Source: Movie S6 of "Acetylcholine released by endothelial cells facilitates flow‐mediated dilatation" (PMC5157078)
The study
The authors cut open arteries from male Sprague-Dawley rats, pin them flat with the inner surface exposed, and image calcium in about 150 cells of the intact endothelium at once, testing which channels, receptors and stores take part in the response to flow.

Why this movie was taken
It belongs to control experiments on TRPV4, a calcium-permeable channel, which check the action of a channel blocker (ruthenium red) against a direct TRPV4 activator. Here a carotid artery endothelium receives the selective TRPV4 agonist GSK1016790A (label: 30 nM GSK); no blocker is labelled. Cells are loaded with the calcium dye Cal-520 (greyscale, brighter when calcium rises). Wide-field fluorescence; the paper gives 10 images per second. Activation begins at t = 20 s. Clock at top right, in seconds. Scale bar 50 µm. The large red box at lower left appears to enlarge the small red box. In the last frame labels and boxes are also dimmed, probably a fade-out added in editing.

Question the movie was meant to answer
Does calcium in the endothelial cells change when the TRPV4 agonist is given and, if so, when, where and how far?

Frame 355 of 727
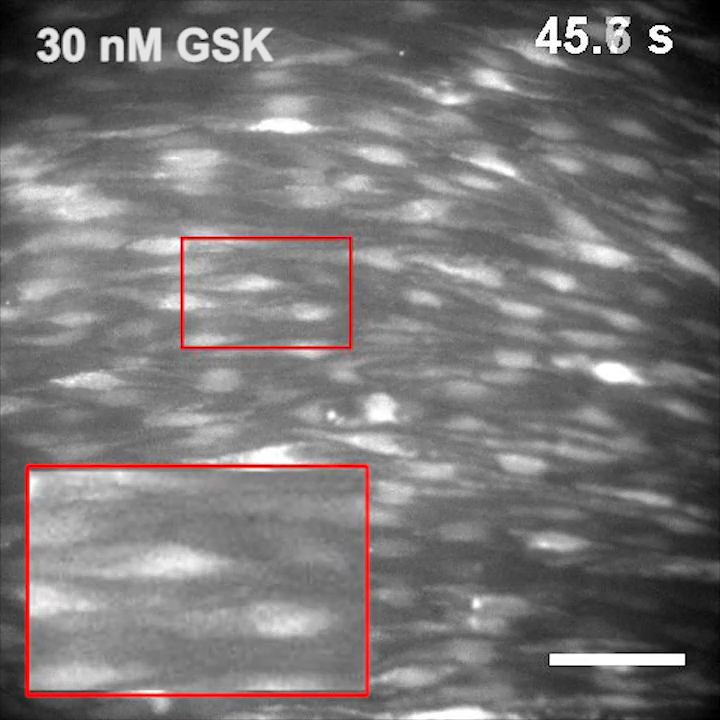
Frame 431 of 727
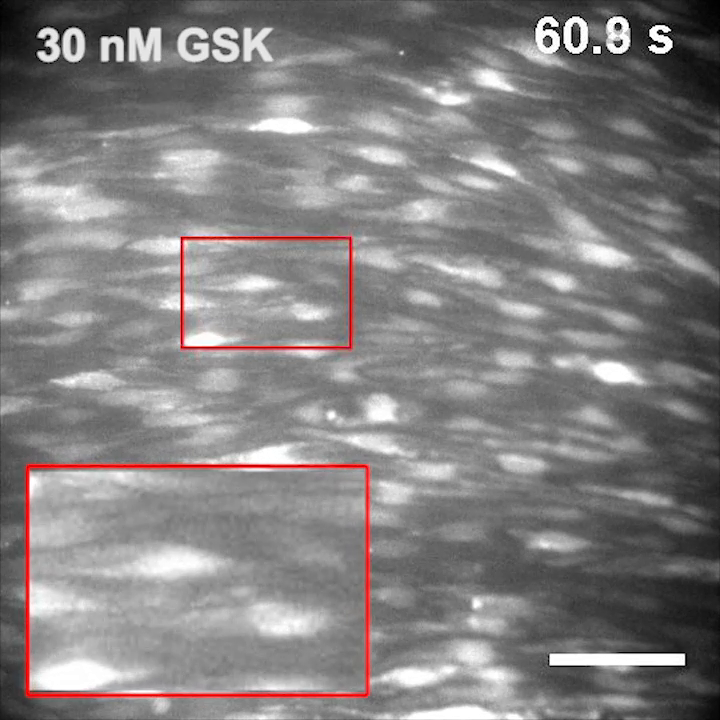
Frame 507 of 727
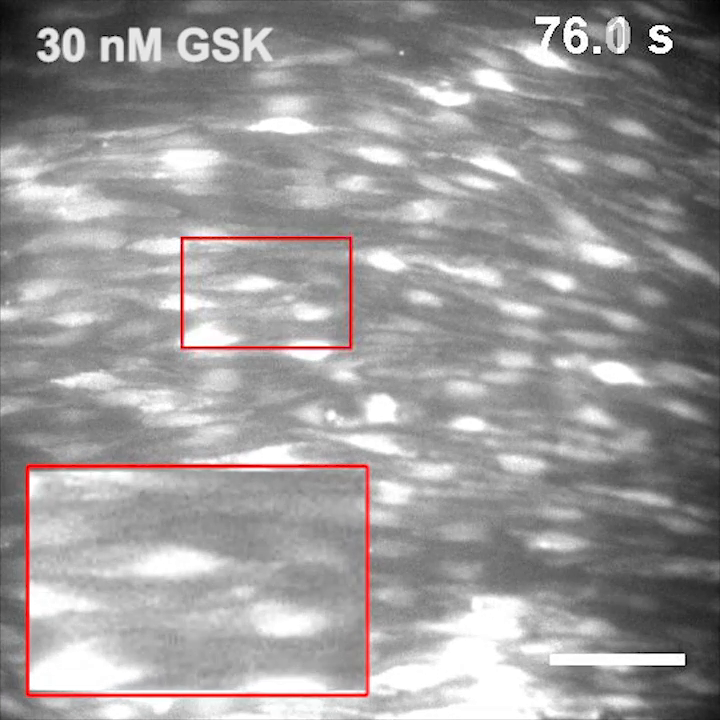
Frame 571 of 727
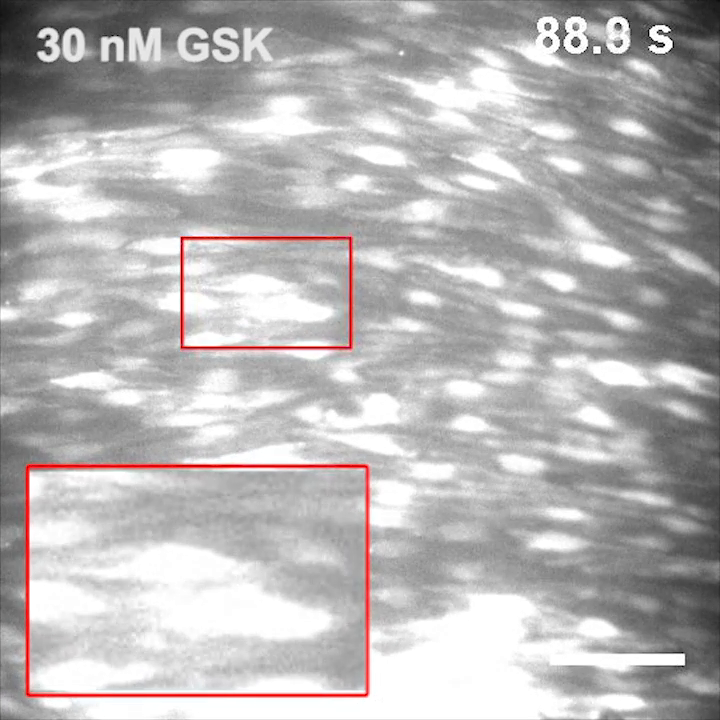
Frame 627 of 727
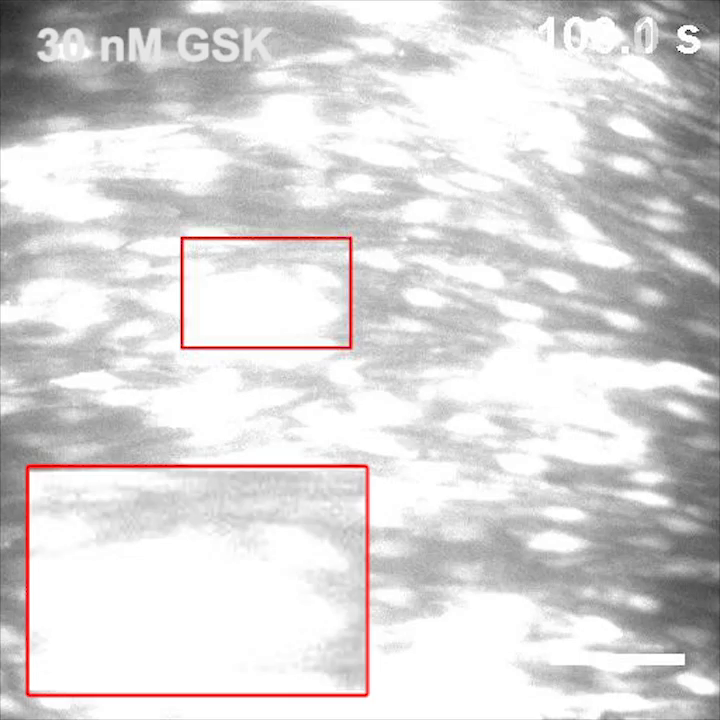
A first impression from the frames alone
One cell oscillates faster and faster before losing its oscillation in a sustained rise. Seen: peaks near 40, 50, 59, 68, 76, 81 and 85 s, with the interval shortening from about 10 s to about 4 s and troughs rising until saturation near 94 s. Most nearby cells do not oscillate visibly over this time. Established: calcium sensitises IP3 receptors, and entry refills stores, so entry can set oscillation frequency. Inference: the cell may report growing TRPV4 entry as frequency, then pass into a plateau. Clipping exaggerates the loss of amplitude, and this is one cell.

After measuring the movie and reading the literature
Steady calcium pulses, not a clear speeding up
An artery-lining cell given a drug that opens TRPV4 calcium channels pulsed about every 8 to 10 seconds on a rising background; the faster pulses credited to it came mostly from beside it, and the apparent end of pulsing cannot be told from an image too bright to read.

Does TRPV4-driven entry make an endothelial cell pulse faster until it locks into a plateau? The deciding tests were whether the late, fast pulses belong to this cell, whether other cells and movies agree, and whether the end is real. The first and third went against the claim; the second gave no firm support.

The pulses are real. The cell is silent for 38 s, then brightens at about 40, 49, 59, 68 and 76 s, with further peaks near 81 and 84 s on a climbing baseline. But the waves near 81 and 84 s are centred to its right and above, and the one near 49 s follows a wave that starts on its right. Keeping only events strongest at the cell leaves five pulses spaced 9.2, 9.6, 8.8 and 8.0 s: close to steady. In favour of the reader, the tissue just below still brightens modestly at 81 and 84 s, so the cell may have joined in. Most nuclear pixels clip from the first pulse, so falling amplitude and the final plateau cannot be read as biology.

Other sites pulse too. Event numbers climb as the drug acts, from 71 to 262 per 10 s in block counts that include haze. Without this cell, 18 of 21 sites had a shorter last than first interval. Removing neighbours' waves weakens that to 7 of 10 (p 0.28), or 16 of 20 (p 0.048) when three events suffice. In the rising phase of the other GSK movie, S7, 16 of 32 sites shorten: no trend, though its 1 s sampling makes this a weak test. Over minutes S7 intervals lengthen (5 of 74 shorten). Flow pulses in S8 lengthen with the same method, so the detector does not create shortening, but that is another stimulus.

What is seen is repeated waves on a rising baseline, some crossing between cells. What is untested here is cause: no dose, calcium, store or IP3-receptor change is in this movie. In rat mesenteric endothelium, GSK waves depend on entry, TRPV4 and filled stores (PMC6692577), so that mechanism is plausible for these waves but does not establish frequency coding.

The source paper describes local events followed by global rises and propagating waves, and Fig. 11G plots crowded transients on a rising baseline. I opened Fig. 11 only, the one listed as showing GSK. The result is ordinary: known GSK waves, with a single-cell acceleration that the pixels do not support.

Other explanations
1. True single-cell frequency coding ending in a plateau (about 10%). For: rising troughs; peaks at 81 and 84 s in ROIs around the cell. Against: near-constant spacing once events are assigned by origin; clipping; no shortening in S7.
2. Field-wide recruitment that shortens intervals as entry grows (about 10-15% as a real per-cell effect). For: block events per 10 s rise from 71 (20-30 s) to 262 (80-90 s); 18/21 unfiltered; flow S8 shows lengthening with the same detector, also with locality (6/33 and 6/35 shorten). Against: weaker with locality (7/10, p 0.28), absent in S7 (16/32). Part of the block count is haze and neighbours counted twice.
3. Pure noise, frame or display artefact for the pulses themselves (under 5%). Against: onset from a flat baseline, main view and inset agree, neighbours stationary.
4. Spontaneous oscillator unrelated to the drug (about 5%). Against: this cell silent for 38 s; only 9 block-level peaks in the field in 0-20 s. No vehicle control movie exists to close this.

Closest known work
Nearest, opened: PMC6692577, rat mesenteric endothelium, Cal-520, 20 nM GSK. Same: local events, slow global rise that plateaus, then large propagating waves (0.05 Hz). Wave number falls without external calcium, with TRPV4 block and with store depletion; the abstract adds PLC and IP3-receptor block. This covers the reader's proposed mechanism tests for wave number, though not for interval. Differs: mesenteric artery, 20 nM; no interval shortening in the passages read. What is left as new: only a possible shortening of intervals early in the response, unproven here.
PMC5157078 (source, opened): same experiment, no interval measure.
PMC12341962 (opened in passages): HEK293 model and data; calcium influx shapes and sustains oscillations. Other cells and stimulus.
PMC7139994 (opened in passages): mouse carotid TRPV4 knockout; event properties, not GSK acceleration.
PMC9008486 and PMC6910018: search listings only.

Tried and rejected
My first reading, that intervals shorten across the field, was narrowed after a locality filter and a rising-phase test on S7. S7 rising phase at other cut-offs: 8/12, 24/50, 12/23, 23/62, 18/43 sites shorten, none significant; to 300 s, 32/80 (p 0.009 for lengthening) and 30/75. S7 is a wavefront overlay sampled at 1 s, so gaps below about 3 s are missed and it is a weak test. Flow S8 is a control for detector bias but has a different time course (1.2 s sampling), so it does not isolate the drug. A nucleus ROI was rejected for heights because of clipping. S1 shows long-lasting pulses in one plotted cell under flow; seen only, intervals not measured. Cannot be run on these files: unclipped raw data, cell borders, dose, external calcium, store or IP3-receptor block, vehicle control.

